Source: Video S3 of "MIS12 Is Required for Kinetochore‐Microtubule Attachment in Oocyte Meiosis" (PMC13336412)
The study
The authors delete Mis12 in mouse oocytes (Mis12 flox/flox; ZP3-Cre) and follow spindles and chromosomes as the oocytes mature in culture. MIS12 belongs to the KMN network of the outer kinetochore, the protein assembly through which chromosomes connect to spindle microtubules.

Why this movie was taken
It shows a Mis12-deleted oocyte without added Ndc80, the comparison for Mis12-deleted oocytes injected with Ndc80 mRNA (Ndc80 encodes another KMN protein). One live oocyte, single panel, injected with mRNAs for EGFP-MAP4 (microtubules, green) and H2B-mCherry (chromosomes, magenta). Oocytes were collected at the germinal vesicle stage, held in IBMX, then washed into M2 medium for confocal imaging: 15 z-slices 3 µm apart, every 10 min. There are 91 frames; the printed clock (h:min:s) runs from 00:00:00 to 15:02:14. A scale bar is drawn without a printed length; the matching figure's bar is 20 µm.

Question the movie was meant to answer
How do the spindle and chromosomes behave over time in an oocyte lacking MIS12, with no Ndc80 added?

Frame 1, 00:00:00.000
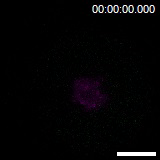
This mouse oocyte is still at, or very near, the germinal vesicle stage: its chromatin remains spread through a nucleus-sized region, and no spindle has formed. H2B-mCherry fills a dim, uneven territory slightly under 20 µm across, if the bar is 20 µm as in the figure. The notch in its side may be where the nucleolus excludes chromatin. EGFP-MAP4 is barely above background in the surrounding cytoplasm, so there is no microtubule array around the nucleus yet; the reporter may also still be accumulating from the injected mRNA.

IBMX keeps cAMP high and CDK1 inactive, holding oocytes in prophase I. After washout, CDK1 normally activates, the nuclear envelope breaks down and the chromosomes condense into bivalents. Mouse oocytes lack centrioles, so many microtubule-organizing centres, together with microtubules nucleated near chromatin, build a ball that becomes bipolar over several hours. Kinetochores then capture microtubule ends, chiefly through NDC80, align the bivalents and silence the checkpoint, permitting anaphase I and polar body extrusion.

MIS12 links the inner kinetochore to NDC80. Deleting it tests whether bipolarity, alignment and division survive when that link is weakened; without added Ndc80, this cell supplies the unrescued baseline.

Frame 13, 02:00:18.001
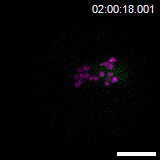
The oocyte has resumed meiosis and entered early prometaphase: its chromatin has condensed into separate bodies, and the first microtubule array is growing beside them. The diffuse H2B territory gained bright foci by 40 minutes, contracted to a mass about 14 µm wide by 1 hour and resolved into clumps by 1:20. The nuclear envelope is unlabelled, but it probably broke down around 40-60 minutes as CDK1 activated, so MIS12 loss did not block meiotic entry here.

During the first hour the chromatin also moved about 9 µm within the oocyte, toward the side where a faint EGFP-MAP4 cloud appeared from about 50 minutes and then built up, probably from nearby organizing centres; rolling of the oocyte could account for some of that shift. The chromosomes then loosened, and by 2 hours they spread over roughly 22 µm, some around the microtubules and a dimmer group trailing away from them. Nascent microtubules may be pulling or pushing nearby bivalents through arms and lateral contacts. Stable end-on attachment normally comes hours later, so this scatter is not yet evidence of a kinetochore defect.

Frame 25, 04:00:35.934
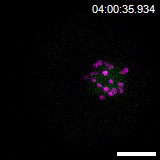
The oocyte has gathered its scattered bivalents around a single microtubule ball, but has not yet given that ball two poles. Between 2:00 and 3:00 the trailing chromosomes closed in on the EGFP-MAP4 cloud and lined its near side. By 3:20 chromosomes surrounded it, and the arrangement has since changed little: separate bodies, roughly the 20 bivalents expected, spread over about 20-23 µm. Those appearing inside may lie on its upper or lower surface, superimposed by projection.

Motors on chromosome arms and lateral microtubule contacts probably achieved this gathering, and it evidently does not require MIS12. Normal mouse oocytes pass through a similar ball, then usually elongate it with chromosomes in an equatorial belt about 3-5 hours after envelope breakdown. At roughly 3 hours, the absence of an axis or belt is not clearly abnormal. Kinetochore NDC80 is known to recruit the crosslinker PRC1 and aid bipolarization, so reduced NDC80 could delay the next step.

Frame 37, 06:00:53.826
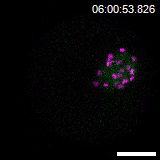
The oocyte is building more microtubules without turning them into a spindle with an equator, and its bivalents remain unaligned about five hours after probable envelope breakdown. The EGFP-MAP4 mass became denser and, from about 5:00, moderately oval (about 1.3 times as long as wide), but it formed no clear poles. Bivalents line both flanks, with others projected over the interior, spread over roughly 19 by 25 µm. They keep changing places without forming an equatorial belt, so their attachments are probably still largely lateral or short-lived.

The study's control oocyte, filmed on the same schedule, already had a belt across a barrel by 5:50, so the delay I left open earlier looks more likely. Weak NDC80 recruitment could explain it, through poor end-on capture and too little PRC1 at kinetochores: Ndc80-deleted oocytes also fail to build a stable bipolar spindle in meiosis I (PMC7253481). This movie measures neither protein.

From about 4:50, the whole assembly moved about 7 µm toward the nearby cortex while the cell outline stayed roughly in place. Actin probably drives this, as in normal spindle migration, suggesting that relocation can begin without alignment.

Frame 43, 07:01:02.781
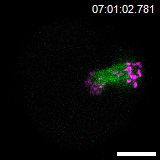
The oocyte has apparently entered anaphase I without ever forming a metaphase plate. Until about 6:40 its bivalents were still scattered over an oval microtubule mass lying obliquely to the cortex. By 6:51 that mass had swung about 40° to point at the nearby cortex, narrowed and lengthened slightly to about 28 µm, with more, smaller chromatin bodies visible, as expected if homologs were separating. Its outer end already bulges beyond the dim cytoplasmic outline of the oocyte. In normal oocytes CDK1 inactivation at anaphase triggers formin-driven actin that pushes the spindle into the cortex (PMC6168559), which would fit. By 7:01 two chromosome groups sit about 19 µm apart, a few bodies lag between them, and dense EGFP-MAP4 marks the midzone, probably bundled antiparallel microtubules. The group far from the cortex looks dimmer, perhaps from depth, so I would not infer unequal segregation yet.

The separation suggests APC/C activation and separase cleavage of arm cohesin, rather than late bipolarization. Onset about six hours after probable envelope breakdown is early: the study's control oocyte aligned first and separated around 10:30. Ndc80-deleted oocytes also enter aberrant anaphase I and have checkpoint defects (PMC7253481), so weakened kinetochores may both attach poorly and fail to delay anaphase; this movie does not test that.

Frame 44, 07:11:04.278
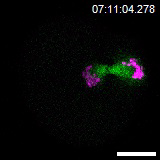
The oocyte has moved from anaphase I into telophase and is pinching off the first polar body. In ten minutes the EGFP-MAP4 midzone narrowed from about 8 µm to a waist of 3-4 µm, with a slightly dimmer gap at its narrowest point. The dim EGFP-MAP4 in the cytoplasm now traces the cell shape: the outline dips inward beside this waist, and the cortical half of the spindle lies in a bulge beyond it. An ingressing actomyosin ring, which is unlabelled here, would cut this furrow and compress the central spindle. The gap may be the protein-dense antiparallel overlap of an early midbody.

The chromosome sets moved only a few micrometres farther apart, to about 23 µm, so most separation was already done. Their separate bodies merged into two compact crescents capping the spindle ends. The laggards have left the midzone, apart from one or two small bodies trailing the cortical set. Chromatin therefore does not visibly obstruct division, and MIS12 loss has not prevented poleward movement. Equal separation is not shown: homologs may have missegregated from the unaligned state, and the inner set's dimness still cannot be read as chromosome number.

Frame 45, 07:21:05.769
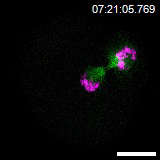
The oocyte is constricting the spindle midzone almost to closure, and the first polar body now stands out from its surface. Although no membrane is labelled, dim cytoplasmic EGFP-MAP4 fills a rounded compartment around the cortical half, set off from the oocyte by a dark cleft except at the waist, so cytokinesis is well advanced. The waist of 3-4 µm has shrunk to a thread of roughly 2-3 µm with a dim gap, leaving a microtubule cone on each side, as expected when a contractile ring compacts the central spindle into a midbody.

The chromosome sets did not move further apart (about 23 µm in projection), but their axis swung by about 25°, mostly through movement of the cortical set. Furrow forces or tumbling of the forming polar body could cause this. The cortical chromatin opened from a crescent into a hook, with its trailing bodies no longer separate.

The inner set now looks nearly as bright as the cortical one, supporting depth or tilt as the reason for its earlier dimness. Equal chromosome numbers remain unproven.

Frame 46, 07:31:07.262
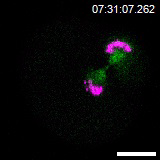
The oocyte is in late telophase I, its two spindle halves still tethered by a narrow EGFP-MAP4 bridge of 1-2 µm. This is probably a midbody; the cytoplasmic link has not visibly been cut. The bridge stayed almost in place while the chromosome axis pivoted around it by about 25°. The cortical set moved most, about 7 µm against 3 µm for the inner one, which fits the new polar body tumbling on its stalk. EGFP-MAP4 haze extends beside the cortical half and is brighter than the oocyte cytoplasm, so it marks polar body cytoplasm, although no membrane is labelled.

The cortical chromatin now forms a smooth arc capping its microtubule cone, so its earlier hook was probably the same plate viewed obliquely. The inner set has compacted, but two or three small bodies sit apart from it on one side. They could be poorly gathered chromosomes or prematurely separated chromatids, either plausible after anaphase from an unaligned state; H2B alone cannot tell which. Whether they rejoin the main mass will be informative.

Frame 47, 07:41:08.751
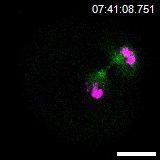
The oocyte is dismantling its anaphase spindle around the midbody while the chromatin compacts, so meiosis I is closing. The EGFP-MAP4 bridge is thinner and knotted but still spans the two halves, somewhat dimmer than at 7:31, so the midbody persists and abscission is not shown. The inner half now keeps its densest microtubules beside the bridge and thins toward the chromatin, as expected if microtubules near the chromosomes are lost first. The EGFP-MAP4 haze around the cortical half fills a compartment about 20 µm across outside the oocyte's outline, which is the first polar body.

The cortical chromatin swung another 7 µm, the inner set only about 2 µm, and their separation stayed near 25 µm, so this is more pivoting rather than segregation. The cortical arc became two joined lumps, from compaction or a changed viewing angle.

The inner chromatin tightened into a ball about 6 µm wide, but a prong projects from it and two small bodies remain apart, dimmer than before. They have not rejoined, making imperfect gathering more likely, though ten minutes is short.

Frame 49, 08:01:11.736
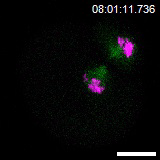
The oocyte is finishing the breakdown of its meiosis I spindle and may be turning toward meiosis II. The last EGFP-MAP4 specks of the midbody, still traceable at 7:51, are gone by 8:01, and both half-spindles have faded into diffuse patches. Microtubule loss does not show that the cytoplasmic link is cut, but the two chromatin sets stay about 25 µm apart, so segregation has ended.

The inner chromatin has reversed its compaction: the 6 µm ball has become a lobed, patchy mass about 8-9 µm wide. Mouse oocytes normally skip decondensation between divisions, so these are probably individual chromosomes loosening as CDK1 activity recovers, although rotation or depth could contribute. The remaining microtubules still lie mostly on the bridge side, so no meiosis II spindle has formed.

A small elongated chromatin body remains apart from the inner mass after 30 minutes, strengthening the case for imperfect gathering. The cortical chromatin also looks uneven, a large lump with a smaller one beside it.

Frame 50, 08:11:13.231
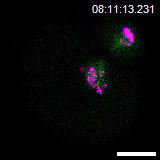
The oocyte is probably entering prometaphase II, because its retained chromosomes have come apart and now surround a small microtubule cloud. In ten minutes the lobed inner mass, 8-9 µm wide, opened into an arc of clumps and separate bodies about 13 µm long. This supports the earlier reading of individual condensed chromosomes loosening as CDK1 activity recovers, rather than a nucleus re-forming; rotation alone would not easily produce new separate bodies. EGFP-MAP4, previously concentrated on the bridge side, now also lies among them. It is no brighter, so leftover microtubules may have been redistributed before much new nucleation.

The cortical set, probably in the polar body, stays mostly clumped, as a dense rod with a dimmer loop at one end. Its asynchrony with the oocyte set suggests the two now occupy different cytoplasmic conditions, though abscission remains unproven.

The small outlying body, now dimmer, remains apart from the inner set about 40 minutes after it was first noted, so it was not gathered during telophase.

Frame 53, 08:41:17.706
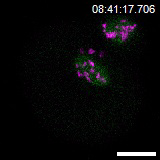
The oocyte is in prometaphase II and has built an elongated, two-ended microtubule array, but its retained chromosomes spread through it unaligned. The EGFP-MAP4 cloud lengthened from about 17 to 22 µm, mainly by 8:31, without much brightening. It is now about twice as long as wide, its long axis roughly across the former anaphase axis. The first-meiosis array never reached such proportions before anaphase. Ndc80-deleted oocytes behave alike, often becoming bipolar only in meiosis II, where factors including extra PRC1 in the cytoplasm support bipolarity without kinetochores, yet their chromosomes stay misaligned (PMC7253481). Here separate chromosomes lie along the array rather than in a belt, and at 8:41 three bodies sit outside it, on the side facing the cortical set; others lay outside at different places earlier, so I cannot tell whether the original outlier is among them. Poor end-on capture probably persists, but half an hour is too soon to call a second alignment failure.

The cortical chromatin loosened at 8:21 and by 8:41 had scattered over about 17 µm, with EGFP-MAP4 among the pieces. The polar body has thus followed the oocyte after a short delay, probably under similar CDK1 activity, which weakens my earlier inference of different cytoplasmic conditions.

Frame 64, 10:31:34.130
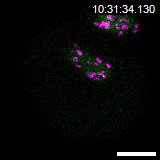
The oocyte has kept its elongated prometaphase II spindle for nearly two hours without aligning its chromosomes, so a second alignment failure now looks likely. By 9:01 the three outlying bodies had been drawn to the array's edge, so the chromosomes can still be gathered without MIS12, as in meiosis I. The array held a length of about 23-26 µm and a width near 12 µm, so its two-ended shape is stable, while chromosomes kept reshuffling along its flanks and ends over about 22-25 µm. At 10:31 they form loose clusters with others between, which does not look like anaphase II. In the study's control oocyte, chromosomes had gathered toward the middle within one to two hours of the meiosis II spindle re-forming; persistently poor end-on attachment would explain why they have not here, though attachments are not visible.

The polar body also remained active. Its chromatin tightened to 10-12 µm by 9:01, ringed a denser EGFP-MAP4 mass at 9:21, then stretched to about 23 µm. Its two groups at 9:51 did not stay apart, which argues against its having divided.

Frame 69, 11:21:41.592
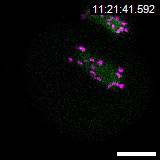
The oocyte has lengthened its prometaphase II spindle without aligning the chromosomes, so this second alignment failure now looks sustained. The chromosome-lined EGFP-MAP4 array grew from about 25 to 29 µm, mostly by 10:51, then kept about that length and became nearly three times as long as wide. Because the elongation stopped and chromosomes still lie along the flanks, middle and both ends, it does not look like anaphase II; tilting into the imaging plane could account for some of the change. A guess is that antiparallel sliding by motors such as kinesin-5, helped by the PRC1 that is abundant in meiosis II cytoplasm (PMC7253481), is stretching an array that has few stable kinetochore fibres to restrain it.

By 11:21 several chromosomes form a loose row partway along the array, but others sit at the ends, and the densest microtubules lie on one side of that row, so it is not a convincing plate.

The polar body again changed shape, compact at 10:41 and stretched by 11:21, with most visible chromosomes near one end. The clock hides part of it, so division there cannot be judged.

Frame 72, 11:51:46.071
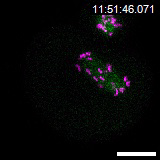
The oocyte is holding its long prometaphase II array without resolving it into a plate or an anaphase. Three or four chromosomes stay clustered at each end for the whole half hour, while those between them keep changing places. The loose row I noted gave way by 11:31 to a chain running lengthwise along one flank, then to a ragged band near the middle. That mobility suggests lateral or short-lived attachments. The end clusters probably lack the stable end-on links, or enough plus-end-directed force, needed to bring them inward. The array is no longer lengthening (about 29-31 µm) and has shifted some 3 µm away from the polar body, so neither end clusters nor length signals segregation.

The polar body's chromatin, in two groups at 11:31, is back by 11:51 as a ring about 12 µm across around dense EGFP-MAP4, so again no division is evident. Such reversals could partly be an elongated array tumbling into end-on view.

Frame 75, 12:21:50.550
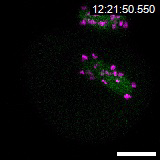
The oocyte remains in prometaphase II, and its chromosomes are still being redistributed along the array rather than aligned or segregated. The cluster at the end farther from the presumed polar body thinned from four or five bodies to two by 12:11. Some probably moved inward, though overlap in projection could hide others. End chromosomes are therefore not all stuck there, as I had suggested; weak or lateral attachments still allow some movement. Several bodies now gather near the middle, but others occupy the opposite end and flank, so there is no plate. Dense EGFP-MAP4 in the thinned half shows that microtubule density does not track chromosome number here. The chromosome span, about 29-32 µm, grew only slightly, with no sign of anaphase II.

The presumed polar body's ring opened after 12:01 into a microtubule array about 24 µm long, lined by chromosomes along its length. It too seems to hold an elongated spindle without a plate; its earlier ring may have been this array seen end-on.

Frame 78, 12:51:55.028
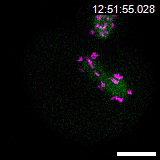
The oocyte remains in prometaphase II, six hours after anaphase I began, and its elongated spindle has become lopsided. The half farther from the polar body keeps a broad mass of dense EGFP-MAP4, while by 12:51 the other half has narrowed into a fainter arm. The array is still about 32 µm long and nearly three times as long as wide, so its two-ended form has not collapsed. Uneven microtubule nucleation or weak crosslinking could explain the asymmetry, though some narrowing may come from tilt.

The chromosomes partly gathered across the denser half at 12:41, but by 12:51 that group had opened onto its flanks and others formed a lengthwise chain in the arm. Two bodies or small clumps persist at the dense end, so some peripheral chromosomes do seem retained there. The chromosome span stays near 32 µm, showing no anaphase II.

The polar body's array tilted at 12:31, then its outline became compact, with chromosomes scattered over about 12 µm of width. This supports tumbling, although contraction remains possible because the clock hides part of it.

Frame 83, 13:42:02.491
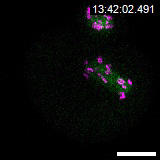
The oocyte remains in prometaphase II, and its lopsided array has partly evened out and shortened. The narrow arm nearer the presumed polar body broadened by 13:11, while the chromosome span fell from about 31 to 25 µm and then held. The lopsidedness I described was therefore transient, probably reflecting weakly crosslinked, remodelling microtubules, although tilt could mimic both changes.

Chromosomes crossed the arm as a ragged row at 13:21, then dispersed along the flanks. Two or three bodies or clumps still occupy the far end, and others form a chain between the ends, so there is neither a plate nor anaphase II. The absence of anaphase II says little about the checkpoint, because unfertilised mouse eggs normally arrest at metaphase II through EMI2; the abnormality is arrest without alignment.

The presumed polar body's chromosome-studded array swung through a large angle between 13:11 and 13:32, then looked more compact, though the clock hides part of it. Its chromosomes stay condensed and unaligned, supporting tumbling over division.

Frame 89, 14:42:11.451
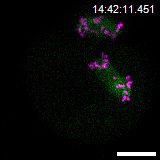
The oocyte has cleared most chromosomes from the middle of its prometaphase II array, leaving a cluster at each end. The redistribution was not steady. Gathering toward the ends was evident by 14:02, a chain reappeared along the middle at 14:22, and by 14:32 the two groups were distinct. At 14:42 their centres lie about 18 µm apart, with one small body between them.

This could be the start of anaphase II, but I favour poleward drift of poorly attached chromosomes. No plate preceded it, and the two groups were no farther apart at 14:42 than the end groups had been at 14:02. The chromosome span stretched by about 3-4 µm at 14:02 but was back to about 28 µm by 14:42, when anaphase should have lengthened it. EGFP-MAP4 remains densest in the far half rather than at the midzone. Dynein-driven transport along microtubules, unopposed by stable end-on attachments, could produce it. Earlier clusters reversed, and sister separation is not resolved, so persistence will matter.

The polar body's chromosome ring, about 12 µm across at 14:12, reopened into an array roughly 23 µm long. Two groups at 14:32 are linked by intervening chromosomes at 14:42, again supporting tumbling over division.

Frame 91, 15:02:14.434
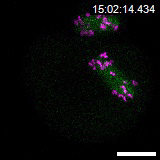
The oocyte ends the movie still in prometaphase II, and the two end groups seen at 14:42 were not the start of anaphase II. By 14:52 at least four bodies lay along the middle of the array again. At 15:02 most chromosomes were back in two end groups about 18 µm apart, with a small pair between them. The chromosome span hardly changed (about 28-29 µm), and segregating sisters would not return to the middle. Repeated poleward accumulation and partial return fits chromosomes riding on lateral or short-lived attachments, though some exchange could be overlap in projection.

The polar body also keeps scattered, condensed chromosomes around its EGFP-MAP4 array, with no visible division.

In this oocyte, losing MIS12 left microtubule assembly, anaphase I, polar body extrusion and an elongated meiosis II spindle possible, but no convincing metaphase plate formed in either meiosis. Weak end-on capture through reduced kinetochore NDC80 would explain this, and Ndc80-deleted oocytes show the same combination (PMC7253481), but one unrescued cell cannot establish it; the Ndc80-injected oocytes are the test.

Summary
Oocyte meiosis relies on kinetochores gripping microtubules of an acentriolar spindle, so that bivalents align before cohesin is cleaved. The Mis12-deleted oocyte began with diffuse germinal vesicle chromatin (0:00), condensed it by about 1:00-1:20, and by 3:20 had gathered its bivalents around one microtubule ball. Gathering probably used chromosome-arm motors and lateral contacts. The ball grew, became moderately oval and moved about 7 µm toward the cortex from about 4:50, but formed no clear poles or equatorial belt. At 6:51 the array had swung to point at the cortex and its end bulged from the oocyte, and by 7:01 two chromosome groups had separated. A furrow closed around the midzone from 7:11, leaving one set in a first polar body, and the last microtubule bridge was gone by 8:01. From 8:11 the retained chromosomes loosened into prometaphase II. By 8:31 their new array was about twice as long as wide, a shape meiosis I never reached before anaphase, and it lengthened to about 29 µm by 10:51. Chromosomes shuffled along it until 15:02 without a plate or lasting separation, while the polar body kept its own chromosome-studded array.

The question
Without MIS12 or added Ndc80, this oocyte built microtubule arrays but aligned its chromosomes in neither meiosis. It nevertheless entered anaphase I, extruded a polar body, formed an elongated meiosis II spindle, then stayed in prometaphase II. The movie answers clearly for the visible behaviour of this one cell: scattered bivalents from 3:20 to 6:40, separation and midzone constriction at 7:01-7:31, and unaligned chromosomes at 8:41-15:02, for example 11:51. By comparison, the study's control oocyte had a plate by about 5:50 and began anaphase I around 10:30. The answer is only partial for MIS12's role. Kinetochore attachments, NDC80 levels and chromosome numbers are not visible, ten-minute projections hide overlap, and the rescue test lies in other oocytes. Ndc80-deleted oocytes also fail to make a stable bipolar spindle in meiosis I, then often make one in meiosis II with misaligned chromosomes (PMC7253481). That parallel supports reduced NDC80 function here, but it remains an inference.

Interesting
First, anaphase I began about six hours after probable envelope breakdown, without a plate (6:40-7:01). Weak kinetochores may signal poorly to the checkpoint, as reported without Ndc80 (PMC7253481). I am confident of the missing plate, but unsure about the checkpoint. Staining MAD2 and MPS1, tracking securin, and challenging mutants with nocodazole would test it; chromosome spreads would show missegregation.

Second, meiosis II chromosomes repeatedly collected at the array's ends and partly returned (14:02-15:02), while the array stayed long. Dynein on lateral attachments, with too few stable kinetochore fibres, could explain this. The behaviour is fairly sure, though overlap contributes; the mechanism is a guess. Faster imaging with kinetochore markers, cold-stable microtubule assays, and dynein or kinesin-5 inhibition would test it.

Third, the polar body loosened its chromosomes from about 8:21, shortly after the oocyte, and kept an array to the end. It may share or retain M-phase activity. The array and its separate compartment are clear; its regulation and final abscission are not. A membrane marker, dye transfer and a CDK1 sensor, with controls, would help.

